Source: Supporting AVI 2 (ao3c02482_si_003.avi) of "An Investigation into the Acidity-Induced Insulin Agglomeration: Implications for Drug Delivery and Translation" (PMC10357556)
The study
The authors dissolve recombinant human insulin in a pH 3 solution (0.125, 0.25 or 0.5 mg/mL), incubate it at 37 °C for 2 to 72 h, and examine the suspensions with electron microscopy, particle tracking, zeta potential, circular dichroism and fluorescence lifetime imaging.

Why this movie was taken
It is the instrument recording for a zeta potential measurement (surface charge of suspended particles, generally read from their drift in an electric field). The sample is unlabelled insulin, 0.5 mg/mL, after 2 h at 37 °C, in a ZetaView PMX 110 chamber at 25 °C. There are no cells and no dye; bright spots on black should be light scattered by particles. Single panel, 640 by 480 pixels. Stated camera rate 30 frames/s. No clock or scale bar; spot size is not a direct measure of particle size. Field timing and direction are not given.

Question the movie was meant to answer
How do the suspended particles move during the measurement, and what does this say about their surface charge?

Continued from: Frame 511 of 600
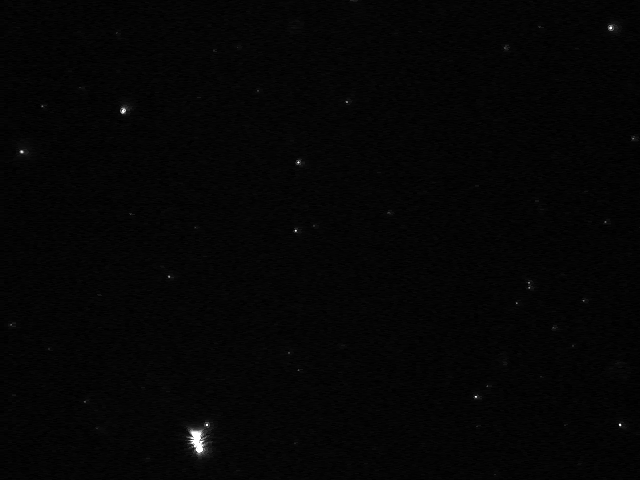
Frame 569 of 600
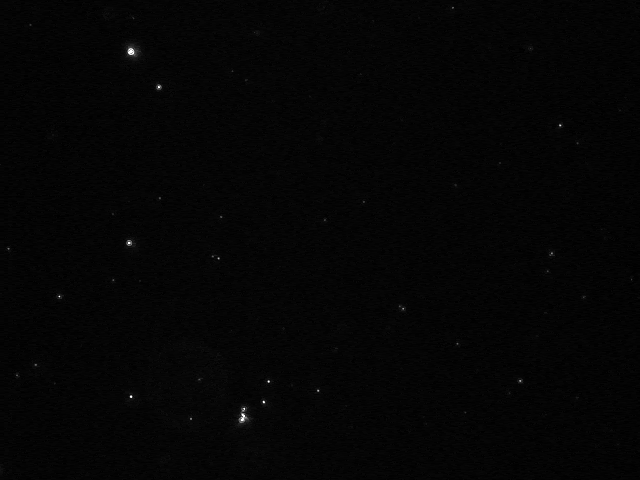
The liquid still carries the aggregates along: slow rise and rightward pulses until frame 540, then one shared step by frame 541, on the usual rhythm. The spiky body and the saturated aggregate at upper left shift by broadly similar amounts, slightly more rightward than up, in keeping with the other steps since the view changed at frame 301. The balance of flow and pulses therefore looks steady, and without the field's polarity the charge sign stays unreadable.

The spiky body dims and loses its spines before the step, then appears as two or three unequal lobes. Spines that fade with brightness fit interference or glare, and weaken the spherulite idea. An irregular, multi-part aggregate turning or leaving the best-lit layer is likelier. Two compact particles lie beside it after the step; one may be its former companion, and no fragment is seen detaching. A hazy scatterer flickers faintly below it, probably a separate particle out of focus.

The upper-left aggregate swells, shrinks, swells and dims again, while a ringed neighbour without a clear predecessor later brightens. Such independent changes favour tumbling or depth shifts over growth or a general change in illumination.

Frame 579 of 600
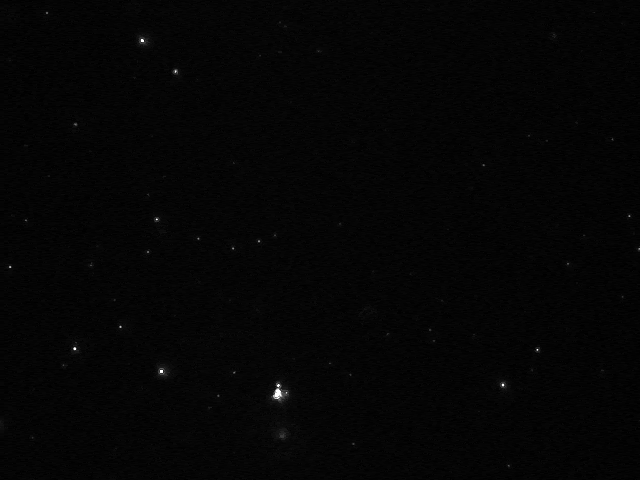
The aggregates make another shared step between frames 570 and 571, on the usual rhythm, then creep only a little by frame 579. The multi-part body, two points left of it and the upper-left pair all lie up and right, but the upper pair moved only about half as far. Brownian wandering during the gap could account for this; slower liquid there is possible. Over the next eight frames individual motions are tiny and mixed, but on average the suspension still rises and shifts right at its usual rate, with a pulse between frames 575 and 579. Continued motion through unrecorded time therefore still fits. The pulses probably mark the field, yet the charge sign stays unreadable without its polarity.

The multi-part body keeps its small upper lobe across the step, so these parts are probably attached. It flares, then shrinks by frame 576, favouring tumbling over growth. Its two compact neighbours have no clear counterparts, and no fusion is seen. The hazy scatterer below it, faintly visible in the last cycle, steps along with it, brightens strongly, then fades, probably at the edge of the visible layer.

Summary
At pH 3, insulin molecules should carry net positive charge, and other work shows that acid also favours smaller assemblies and partly unfolded monomers, which can aggregate. Molecules that small would be invisible here, so the scatterers are probably aggregates, though contaminants cannot be excluded.

Two motions are superposed throughout. The aggregates rise steadily, as bulk flow would carry them, and move right only in pulses of about five frames, separated by five-frame pauses. Every 30 frames (about 1 s, if the stated rate holds) they step up and right, usually about five times as far as they creep per cycle in each direction. The same motions therefore probably continue through unrecorded time, longer before frames 151 and 451. At frame 301 the population in view was replaced, probably by a change of position or depth, or fresh sample. The rise then fell to roughly half or less of its earlier pace, while the pulses kept their size. Aggregates flickered and changed outline reversibly, probably by tumbling or changing depth. No fusion, splitting or sustained growth was seen.

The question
The movie answers the motion part well and the charge part only in outline. The rightward pulses are the best sign of the measuring field: they recur in all twenty cycles, leave the rise unmodulated, and are absent from the companion size recording of the same kind of suspension, where sideways drift is steady. The field probably switches on and off, or reverses against a steady drift. Bright and faint aggregates respond alike (about 0.3 pixel per frame during a pulse), as expected for similar zeta potential at different sizes, but also for flow driven along charged walls. Unequal individual shifts (frames 151, 451, 571) are no larger than Brownian motion predicts, so they show no difference in charge. With electrode polarity, field strength, scale and wall flow unknown, neither the sign nor the size of the zeta potential can be read. Wide spacing is compatible with repulsion, but low concentration explains it equally well. Positive charge remains an expectation from pH.

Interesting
1. Pulsed sideways motion survives the change of view at frame 301 while the rise slows. Two independent drivers are likely: a field for the pulses, and place-dependent background flow for the rise. How much of each pulse is electrophoresis is unsure. Recording at zero voltage, with reversed polarity and at several depths, with particles of known zeta potential, would separate it from wall-driven flow and give the sign.

2. A multi-part body loses its spines as it dims (frames 511–541), then keeps a small upper lobe across the step to frame 571, while other aggregates swell, shrink and become lobed within a few frames (frames 238–241, 479–509). Tumbling clusters of attached aggregates are moderately likely; depth changes also contribute, and insulin identity and amyloid structure are unproven. Thioflavin T imaging, electron microscopy, tracking at fixed depth with unsaturated exposure, and a filtered, protein-free pH 3 blank would test this.

3. A few very bright scatterers sit among many faint ones. Assembly may be uneven after only 2 h, with a few aggregates growing far ahead, or the bright ones may be dust or undissolved insulin. I am unsure, because brightness also depends on depth and illumination. Filtering before incubation, then counting and sizing particles from 0 to 72 h beside a blank, would show whether they form anew.

